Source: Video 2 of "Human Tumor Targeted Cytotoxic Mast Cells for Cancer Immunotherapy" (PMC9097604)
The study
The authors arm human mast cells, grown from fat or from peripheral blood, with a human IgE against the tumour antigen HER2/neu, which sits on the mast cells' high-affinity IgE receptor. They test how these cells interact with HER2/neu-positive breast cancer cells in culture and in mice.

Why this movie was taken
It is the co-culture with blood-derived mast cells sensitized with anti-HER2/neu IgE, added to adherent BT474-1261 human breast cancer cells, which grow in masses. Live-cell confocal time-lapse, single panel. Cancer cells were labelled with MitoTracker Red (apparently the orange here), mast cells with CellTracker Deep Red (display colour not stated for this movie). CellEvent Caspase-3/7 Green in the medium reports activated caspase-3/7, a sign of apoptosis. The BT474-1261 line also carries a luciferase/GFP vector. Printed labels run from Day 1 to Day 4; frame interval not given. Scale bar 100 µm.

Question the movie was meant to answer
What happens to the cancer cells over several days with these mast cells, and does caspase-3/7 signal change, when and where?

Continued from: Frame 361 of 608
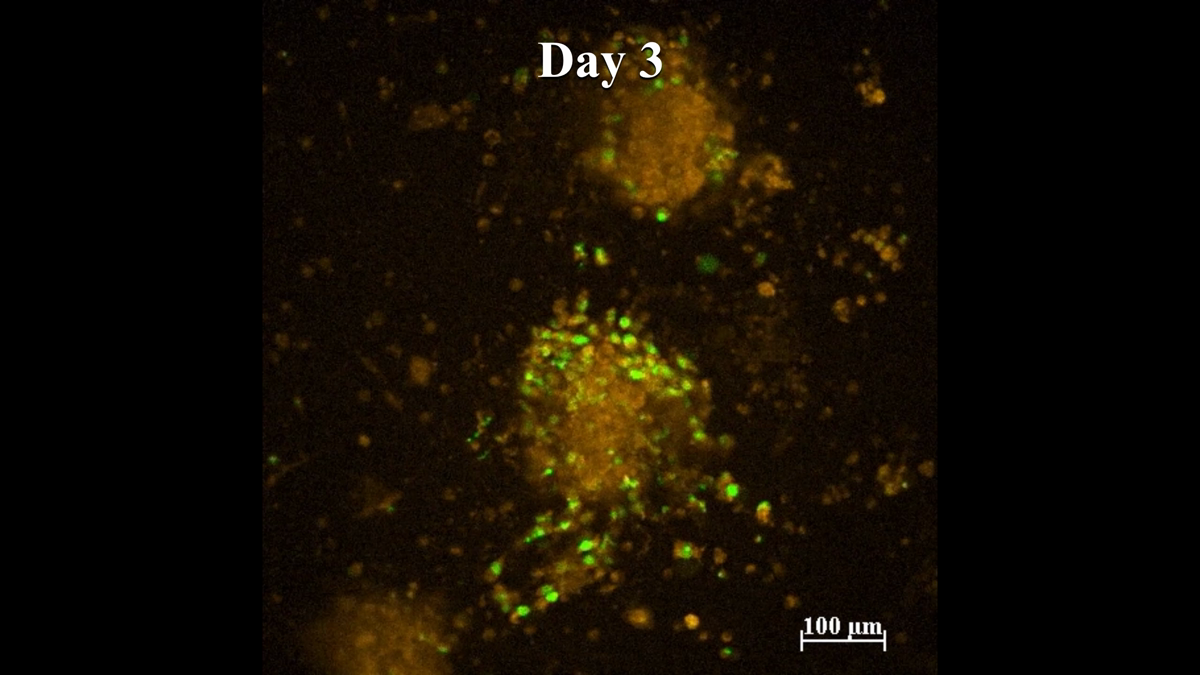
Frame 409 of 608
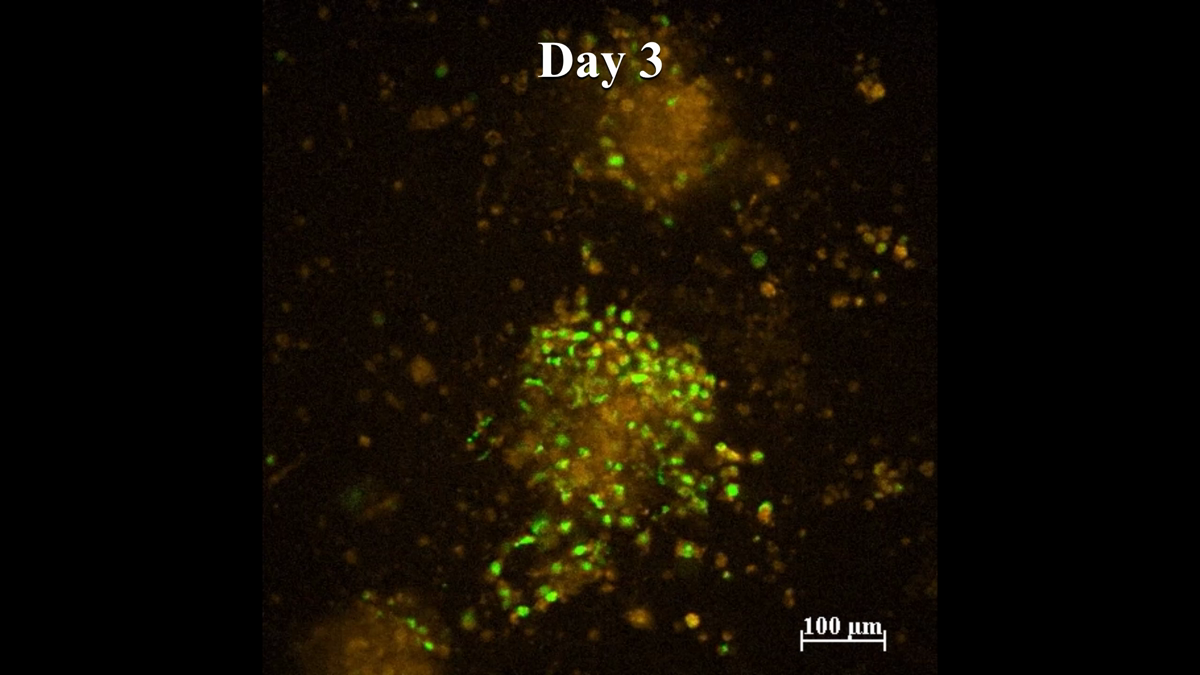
The lower cancer colony is now dying from the rim inward. Caspase-3/7 signal, dense at the upper rim before, fills the right flank and lower body as compact nuclear spots, gaining most by mid-interval and more slowly afterwards. Cells already positive at the rim mostly keep their places and signal, so the increase reflects newly dying cells rather than the same ones moving, though settling may bring some into focus. The outline barely changes, suggesting the contractile phase is largely over. Progressive loss of cell contacts or inward-diffusing death signals could both drive this spread.

The retracted neighbour now gains a row of spots along its facing edge. The upper colony lags: one cell on its lower rim brightens steadily, but on the opposite flank the signal halves within a single time step in mid-interval. At that same step a positive cell at its lower tip dims, and a large, diffusely labelled rounded body in the gap vanishes after growing brighter all along. Isolated cells nearby stay sharp, so a field-wide focus shift is unlikely. Loosely held material probably lifted or was displaced together, which argues against recovery; rupture of the body is possible, and GFP may contribute to its signal. Mast-cell contact remains unidentifiable.

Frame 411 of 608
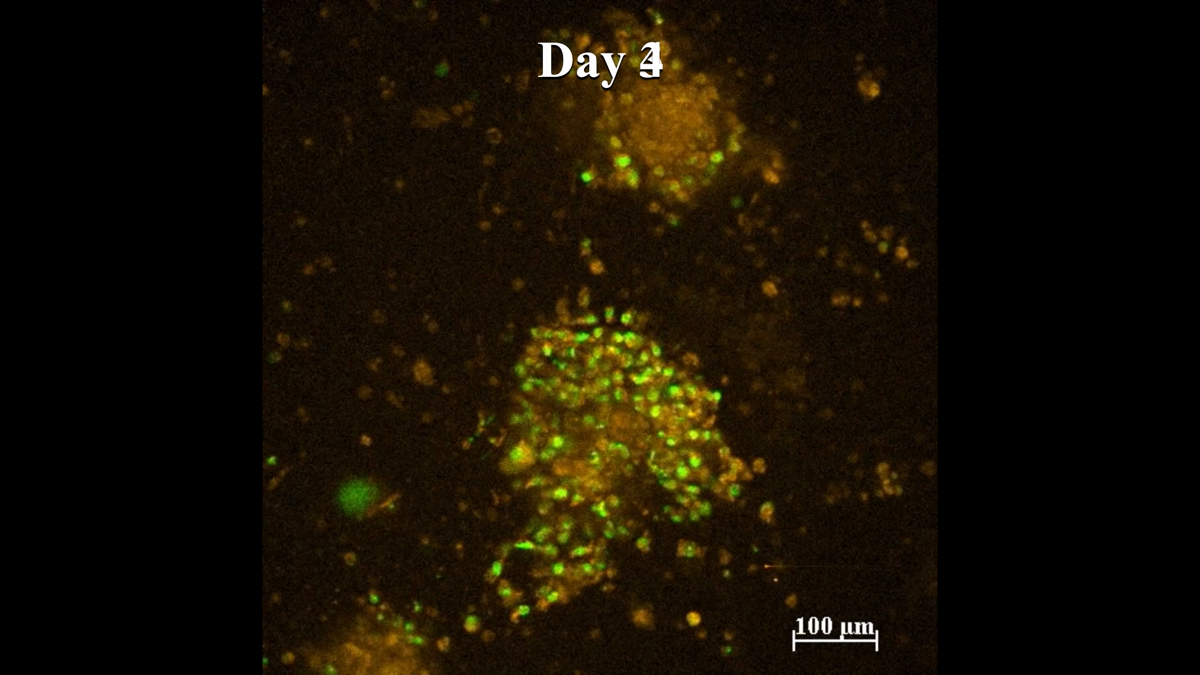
Caspase-3/7 activation now involves most of the resolvable cells in the lower cancer colony, so death there has become collective. Many long-standing rim spots keep their places, while between and beneath them reporter-positive rounded cells fill the upper half and right flank, leaving only a blurred core with little signal. The step coincides with the switch to Day 4, probably across a recording gap, and focus is sharper, so some of these cells may have been dying already.

The upper colony shows the same two causes. Reporter-positive cells are visible again on its faded flank, supporting focus loss rather than recovery, and a bright cell appears at its lower margin.

Several bright cells off the lower colony's right flank are now dim or missing, fitting late apoptotic leakage or detachment. Many positive cells still hold MitoTracker, which can remain bound after depolarization and so does not show viability. A faint diffuse body beside the fibre brightens, but its identity is unclear. Mast-cell contact remains unidentifiable.

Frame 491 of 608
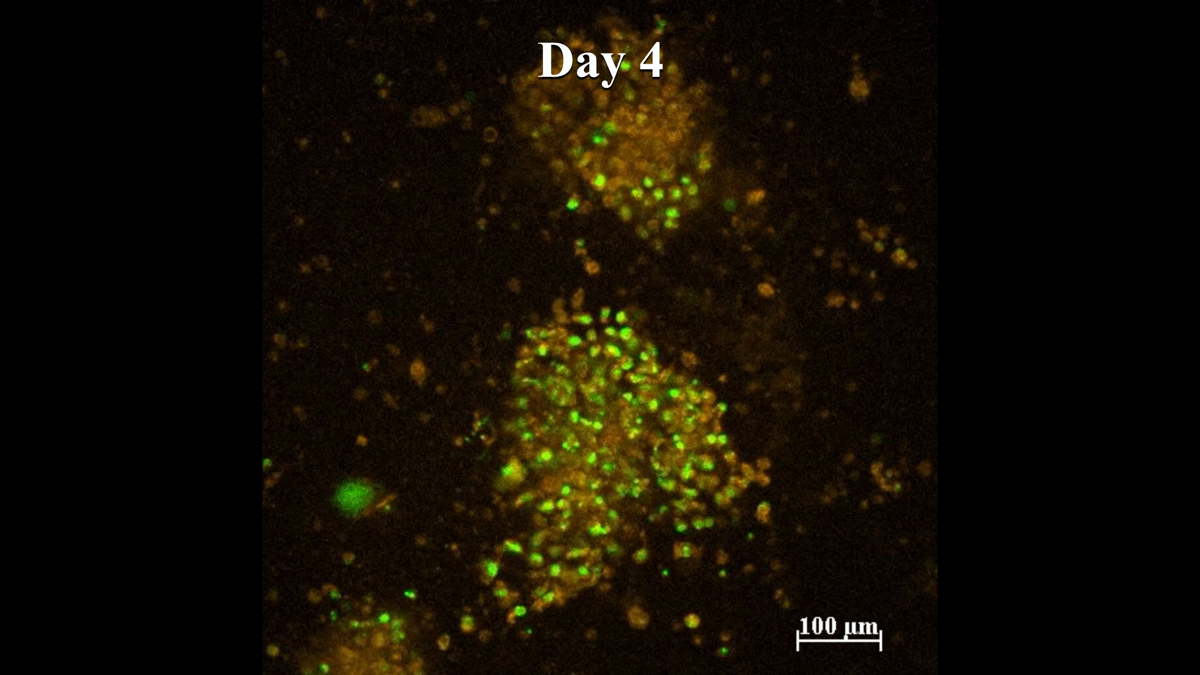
The upper cancer colony is now joining the collective death while it slumps as one loosely attached mass. Its lower-rim cells and a neighbouring loose group shift toward the lower colony, the outermost by roughly 25–35 µm, while nearby isolated cells stay almost put, so this is not stage drift. The move is fastest near the start and has almost stopped by mid-interval, as expected of a mass that slips and then comes to rest. Surviving cell-cell contacts probably carry it along after its grip on the dish weakens. Its left flank emerges from blur as separate rounded cells, fitting a dome that tilts or settles.

Caspase-3/7 signal on the lower rim grows gradually from a few cells to a cluster of compact nuclear spots, and two more brighten late on the left side. Some may have come into focus already positive, but most of the central mass remains reporter-negative.

In the lower colony, rim signal largely persists while the blurred core and right-hand notch fill with rounded, often positive cells. Inward-spreading apoptosis and settling probably both contribute. Mast-cell contact is still unidentifiable, so soluble mediators and loss of adhesion remain equally possible causes.

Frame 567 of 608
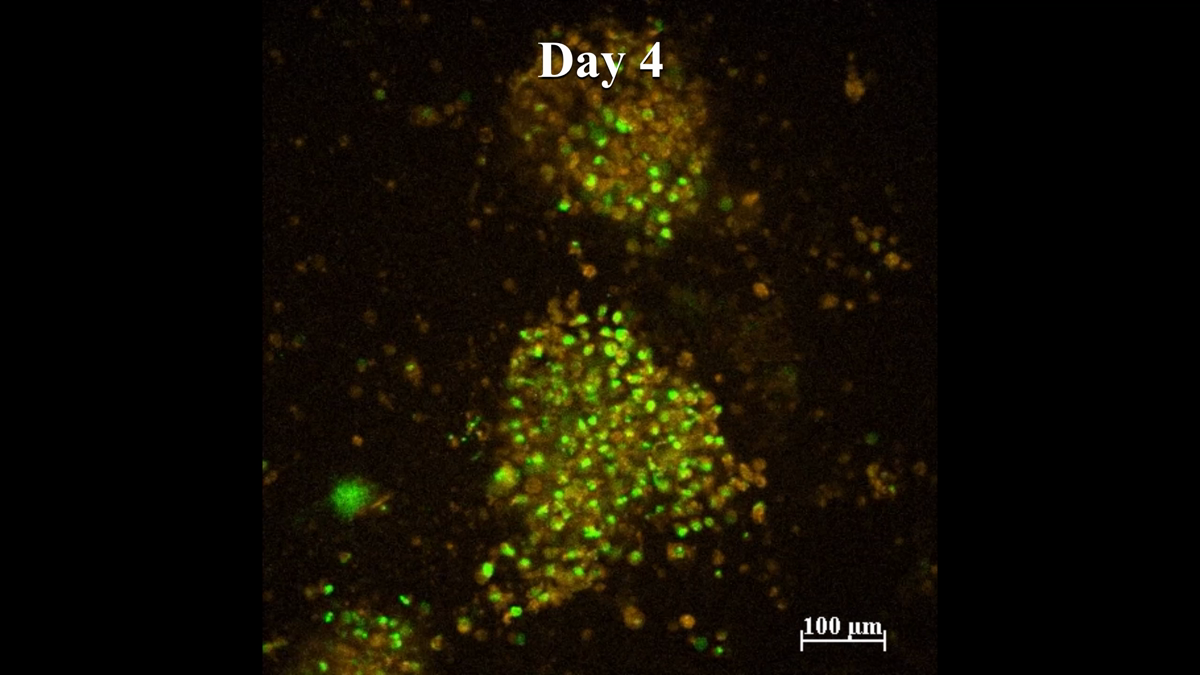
Apoptosis has now reached the core of the lower cancer colony, completing the inward spread. Between rim cells that barely move, compact caspase-3/7 spots accumulate gradually through the centre and lower body while the blurred middle resolves into separate rounded cells. Settling into focus probably reveals some of these. The dying cells stay put, and the colony's outline holds, so corpses are accumulating with little sign of clearance.

The retracted neighbour follows, its edge row growing into a cluster of positive cells. The upper colony's slump has largely stalled, as its lower rim hardly advances. Its interior cells become distinct, and several carry signal by the end, though many remain negative.

Death in three separated colonies on staggered schedules suggests a shared insult, such as soluble mediators or general culture stress, meeting different local resistance. Most scattered loose cells stay reporter-negative, so sensitivity differs, but their identity is uncertain, and without a control, mast-cell causation remains unproven.

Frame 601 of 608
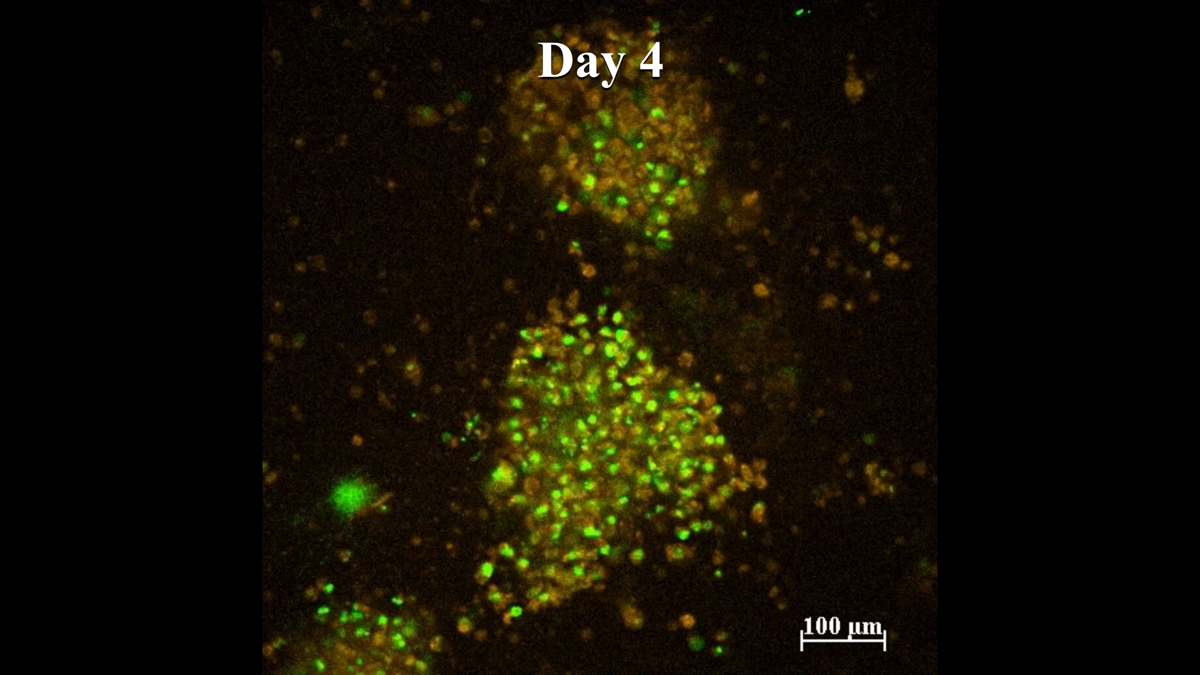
The lower cancer colony is close to the end of its collective death: most of its cells are already caspase-3/7-positive and the spots mostly keep their places, but signal still deepens and widens in the core, so the process has slowed rather than stopped. Its corpses still show no obvious clearance.

The upper colony keeps gaining positive cells overall, yet some of its cells now lose signal. One interior cell swells and brightens sharply early on, stays compact briefly, then fades into a broad, weak patch by mid-interval and does not recover. Two or three cells at the lower rim gain weak, diffuse haloes around or beside spots that mostly persist. This fits secondary necrosis, in which uncleared apoptotic cells swell and leak their contents, though small focus shifts could blur some of them. Where signal fades here it therefore probably marks late death rather than rescue, and counting bright spots would underestimate how many cells have died.

The retracted neighbour gains more positive cells too. Many upper-colony cells and most loose cells remain reporter-negative. Mast-cell contact is still unidentifiable, so the cause stays open.

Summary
HER2 on the cancer cells can in principle cross-link IgE on mast-cell FcεRI. This is known elsewhere to release granule mediators within minutes and TNF over hours, but neither step was visible here. On Day 1 (frames 1–211), BT474-1261 colonies spread, flattened and joined, while caspase-3/7 activation stayed rare and partly faded, until the small cluster began to die late that day. On Day 2 (to frame 279), the two large colonies shared a broad junction, yet the small cluster was fraying and shedding apoptotic cells. Between frames 279 and 283, at the Day 3 switch and probably across a recording gap, every large colony retracted, losing about 40% of the covered area, while loose cells stayed in place. During Day 3 (to frame 409), rim cells of the lower colony loosened, then activated caspase-3/7, and death moved inward. By early Day 4 (frame 411), most of its resolvable cells were positive. The core followed by frame 567. The upper colony and retracted neighbour lagged and were still gaining positive cells at frame 601. Many upper-colony cells and most loose cells remained negative then, and some fading signal suggested late, leaky death.

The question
Partly answered. The cancer colonies first spread and join (frames 1–211), then lose adhesion (frame 283) and undergo widespread apoptosis (frames 361–601). Caspase-3/7 signal clearly changes: sparse on most of Day 1, strongest in the small cluster from late Day 1 through Day 2, concentrated at the lower colony's rim on Day 3, and through most of that colony on Day 4, with the others partly positive. Focus changes, recording gaps and GFP blur exact counts, but not this trend. The movie does not show that anti-HER2/neu mast cells cause the death. No separate mast-cell dye signal is displayed, no contact or degranulation is resolved, and no control without mast cells or sensitizing IgE is shown. In earlier work with fat-derived mast cells and SK-BR-3 cells, non-specific IgE did not lead to killing [PMC6387946], so an IgE-specific effect is plausible here but untested.

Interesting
1. Retraction and rounding precede most caspase signal (frames 283–361). Lost anchorage may trigger anoikis, perhaps through mast-cell proteases. The order is fairly certain, its cause is not, because the recording gap hides the onset. Image continuously with an integrin-adhesion reporter, adding tryptase/chymase inhibitors or a caspase inhibitor; retraction persisting under caspase block would place it upstream.

2. Death spreads from rim to core, and colonies die on staggered schedules over days (frames 317–601). Reporter signal covered about 2% of the lower colony's deep core at frame 317, 23% at 409 and 74% at 601. A diffusing factor such as TNF, progressive contact loss or culture stress could explain this. In related work, supernatant from activated mast cells was enough to kill SK-BR-3 cells and TNF blockade reduced it [PMC6387946], while another study implicates direct mast-cell nanotube contacts [PMC9220880]. The pattern is moderately certain, since settling and focus contribute. Compare TNF blockade, conditioned medium and mast cells with non-specific IgE, using z-stacks.

3. Most loose cells stay caspase-negative as colonies die: only about 2–5 of some 95 are positive (frames 411–601). They may be mast cells resistant to their own mediators, or surviving cancer cells that could regrow. The first is more likely: in the companion movie with fat-derived mast cells, most similar small loose cells carry the mast-cell dye and stay negative, and earlier work found killing without mast-cell death [PMC6387946]. The observation is fairly secure, their identity here is not. Show the mast-cell dye separately, stain for HER2, tryptase and viability, and replate survivors.

